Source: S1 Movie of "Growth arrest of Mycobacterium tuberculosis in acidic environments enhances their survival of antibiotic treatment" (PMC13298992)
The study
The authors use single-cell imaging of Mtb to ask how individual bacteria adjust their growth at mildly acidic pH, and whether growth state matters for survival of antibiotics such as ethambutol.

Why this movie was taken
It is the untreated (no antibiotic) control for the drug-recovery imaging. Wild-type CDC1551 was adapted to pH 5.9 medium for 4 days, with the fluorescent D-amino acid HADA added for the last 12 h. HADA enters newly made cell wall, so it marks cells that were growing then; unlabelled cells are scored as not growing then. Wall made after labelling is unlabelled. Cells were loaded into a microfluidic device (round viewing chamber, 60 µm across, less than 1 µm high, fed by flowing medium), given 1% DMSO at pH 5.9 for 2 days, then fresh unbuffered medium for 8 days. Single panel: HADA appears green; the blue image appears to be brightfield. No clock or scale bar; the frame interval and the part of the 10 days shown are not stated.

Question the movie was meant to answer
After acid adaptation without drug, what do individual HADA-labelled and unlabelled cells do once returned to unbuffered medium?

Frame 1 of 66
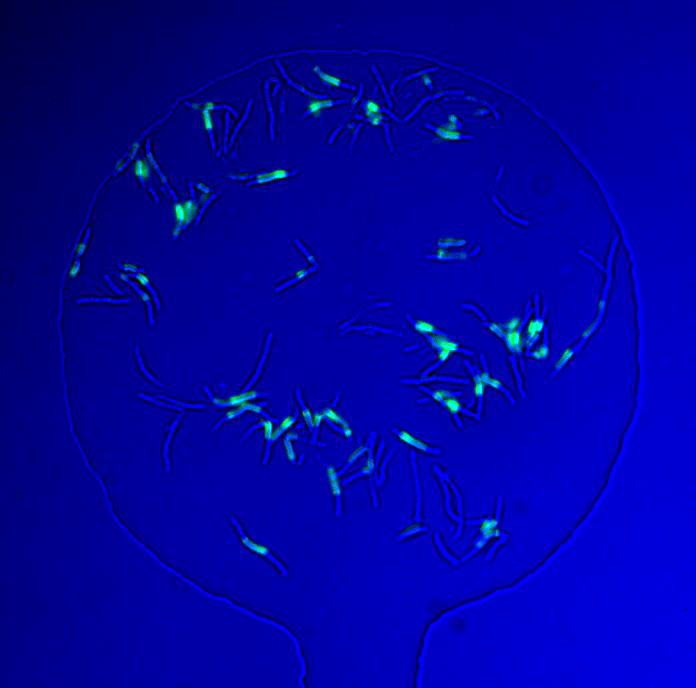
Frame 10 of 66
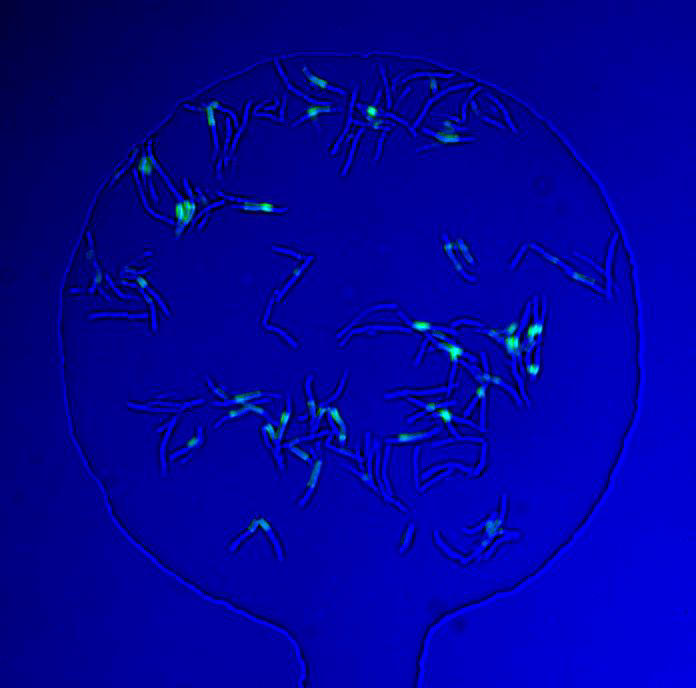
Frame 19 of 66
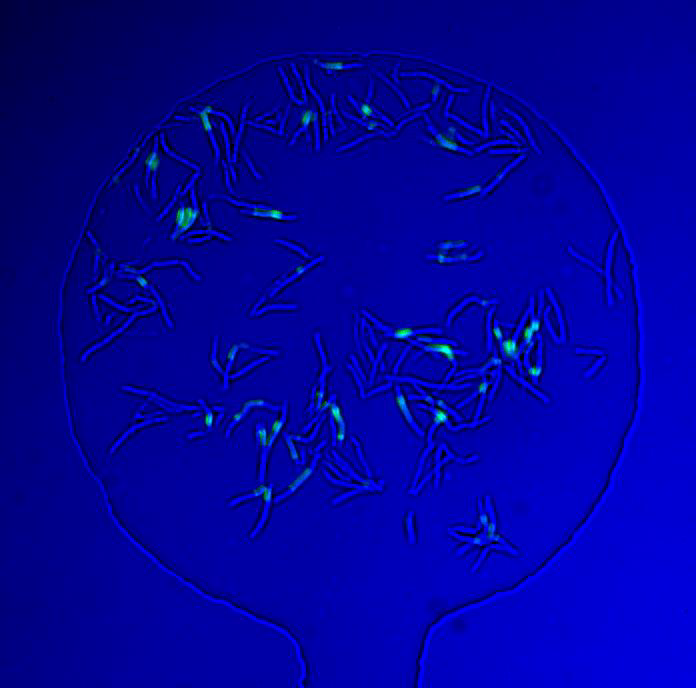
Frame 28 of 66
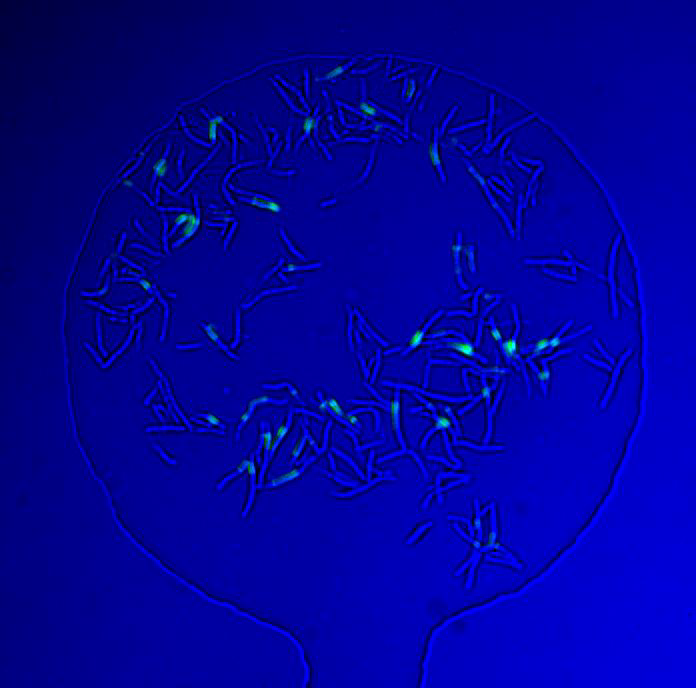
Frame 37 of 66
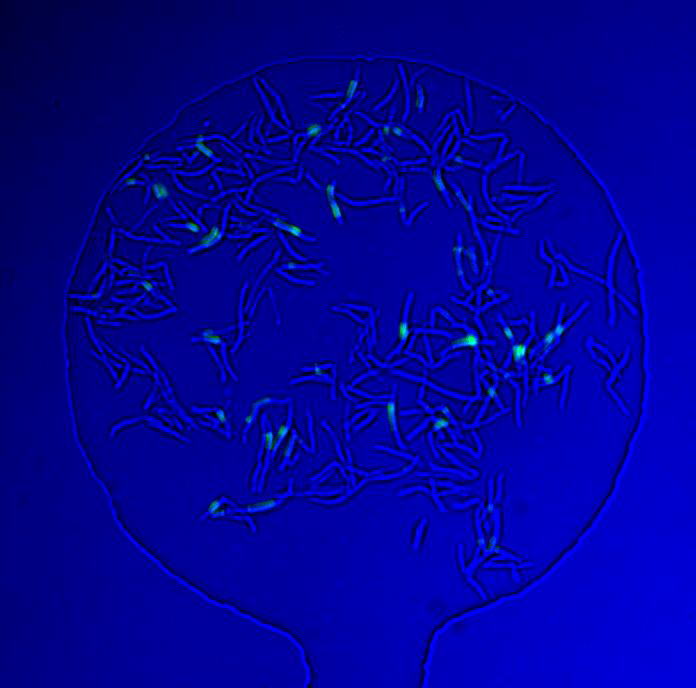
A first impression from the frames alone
Two neighbouring labelled cells share a long arrest while the population around them at least triples. Seen: the two rods stay side by side, turning as a unit, with no clear elongation or division while they can be outlined. The two HADA spots on the longer rod stay about 2.3 µm apart to the end. Unlabelled wall beyond the spots suggests growth after labelling, then a stop. New angle: both members behave alike, not just one. If they are sisters (inference), arrest may have been set in the mother before division and inherited. Chance pairing, damage or death could also explain it. Because HADA scores these as growing cells, past growth did not guarantee recovery.

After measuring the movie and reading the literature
Two touching labelled TB cells never regrow
Two tuberculosis bacteria lying side by side stayed almost the same length while cell area around them nearly quadrupled, but whether they are sisters is unknown, and the paper already counts labelled cells that do not regrow.

What this movie cannot tell comes first: whether the two rods are sisters, whether neighbours share arrest more often than chance, and whether the rods are dormant or dead. The pair is already together in frame 1 and nothing reports viability.

What it does show is a pair of faintly HADA-labelled rods that hardly change. The short rod is 31.4 ± 1.1 px (3.3 µm) through frames 1 to 47, with no trend. The long rod gains at most 4.5 % between frames 5 and 47. The same pipeline sees a labelled neighbour lengthen from 89 to 99 px in ten frames, and cell area in the chamber rises 3.8-fold over the movie. After frame 47 other cells overlap the pair and only the eye can follow it.

One measurement goes against strict arrest. The long rod's labelled stretch is constant, but its unlabelled caps grow from 30.2 to 32.8 px in total. That is where slow polar growth would appear, although 0.3 µm is close to the error. The distance between label spots, used by the first reader, cannot test arrest in an organism that grows at its poles.

The label also bears on inheritance. The long rod has about 32 px of unlabelled cap, the short rod about 6 px. If caps are wall made after labelling (inference), the long rod stopped later. That is awkward for one stop set in a mother, but it does not exclude kinship: the labelled stretches are not very different in length, and mycobacterial sisters often grow unequally. A third labelled rod, lying apart, is also nearly unchanged from frame 11 to 37. Three such cells against 36 to 43 labelled objects in frame 1 is compatible with a background of non-regrowing cells.

Selected labelled bodies also keep their length in the other movies: two in acidic medium, two in neutral medium, and a V-shaped pair under ethambutol, where that is expected.

The source paper already plots the main point. In this protocol 11 % of 361 HADA-positive cells did not regrow, and pulse-chase cells are classed as converted to nongrowing. I found no sister or neighbour comparison in what I read. Clustering of arrest in lineages is published for E. coli with real pedigrees.

My reading, about 80 % likely: two ordinary non-regrowing cells that touch. What remains new is one pair of unknown kinship. Many pairs followed from birth, a random-neighbour baseline and a viability reporter would be needed.

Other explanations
1. Arrest set in the mother and inherited by sisters (first reader). FOR: touching, turning as a unit, bridged at one end; labelled stretches differ only moderately (33 and about 26 px), so they could have been similar cells when labelled. AGAINST: the long rod carries about 32 px of unlabelled cap and the short one about 6 px, so they did not stop together; a lone third cell is also arrested; pair chosen after the fact. Asymmetric growth of mycobacterial sisters means the pattern does not exclude kinship. About 10 %.
2. Death or damage. FOR: no regrowth in fresh medium. AGAINST: outlines stay intact to frame 47; HADA loss also fits bleaching. This sits inside the best explanation, because 'non-growing' in the paper does not separate death from dormancy; cannot be decided.
3. Very slow growth of the long rod, not arrest. FOR: p = 0.006, gain located in the caps. AGAINST: 0.3 µm is close to segmentation error. About 30 % for the long rod only.
4. Artefact of focus, tracking or compression. AGAINST: whole outlines in 32 and 46 frames; pipeline detects growth in a control cell. Under 5 % to frame 47.
5. Local starvation. AGAINST: open space, neighbours nearby grow. Under 3 %.

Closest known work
PMC13298992 (source, opened): nearest. Same movie; counts labelled cells that do not regrow (11 % of 361) and defines conversion to nongrowing. What is left as new: only that two such cells touch, n = 1 pair.
PMC6122811 (opened by keyword passages): E. coli, growth-arrested or dead cells cluster in the lineage, with real pedigrees and simulations. Same idea as inherited arrest; differs in organism and evidence.
PMC12872448 (opened by keyword passages): single-cell killing in mycobacteria; no sister test in the passages returned.
PMC6978421 (abstract in search only): variable lag of new-pole growth in mycobacteria; a lead for unequal sisters.
PMC5738893 (abstract in search only): non-growing viable cells in microfluidics; species not checked.

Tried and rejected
Spot-to-spot distance as a test of arrest: rejected, polar growth leaves it unchanged. First enlargements missed the pair, redone. A first segmentation run gave no output, replaced. Lengths after frame 47: abandoned, overlap. Conversion to hours: interval not stated. Sister-concordance test: cannot be run without pedigrees. Full fate census of labelled cells: not done, only HADA objects in frame 1 counted.

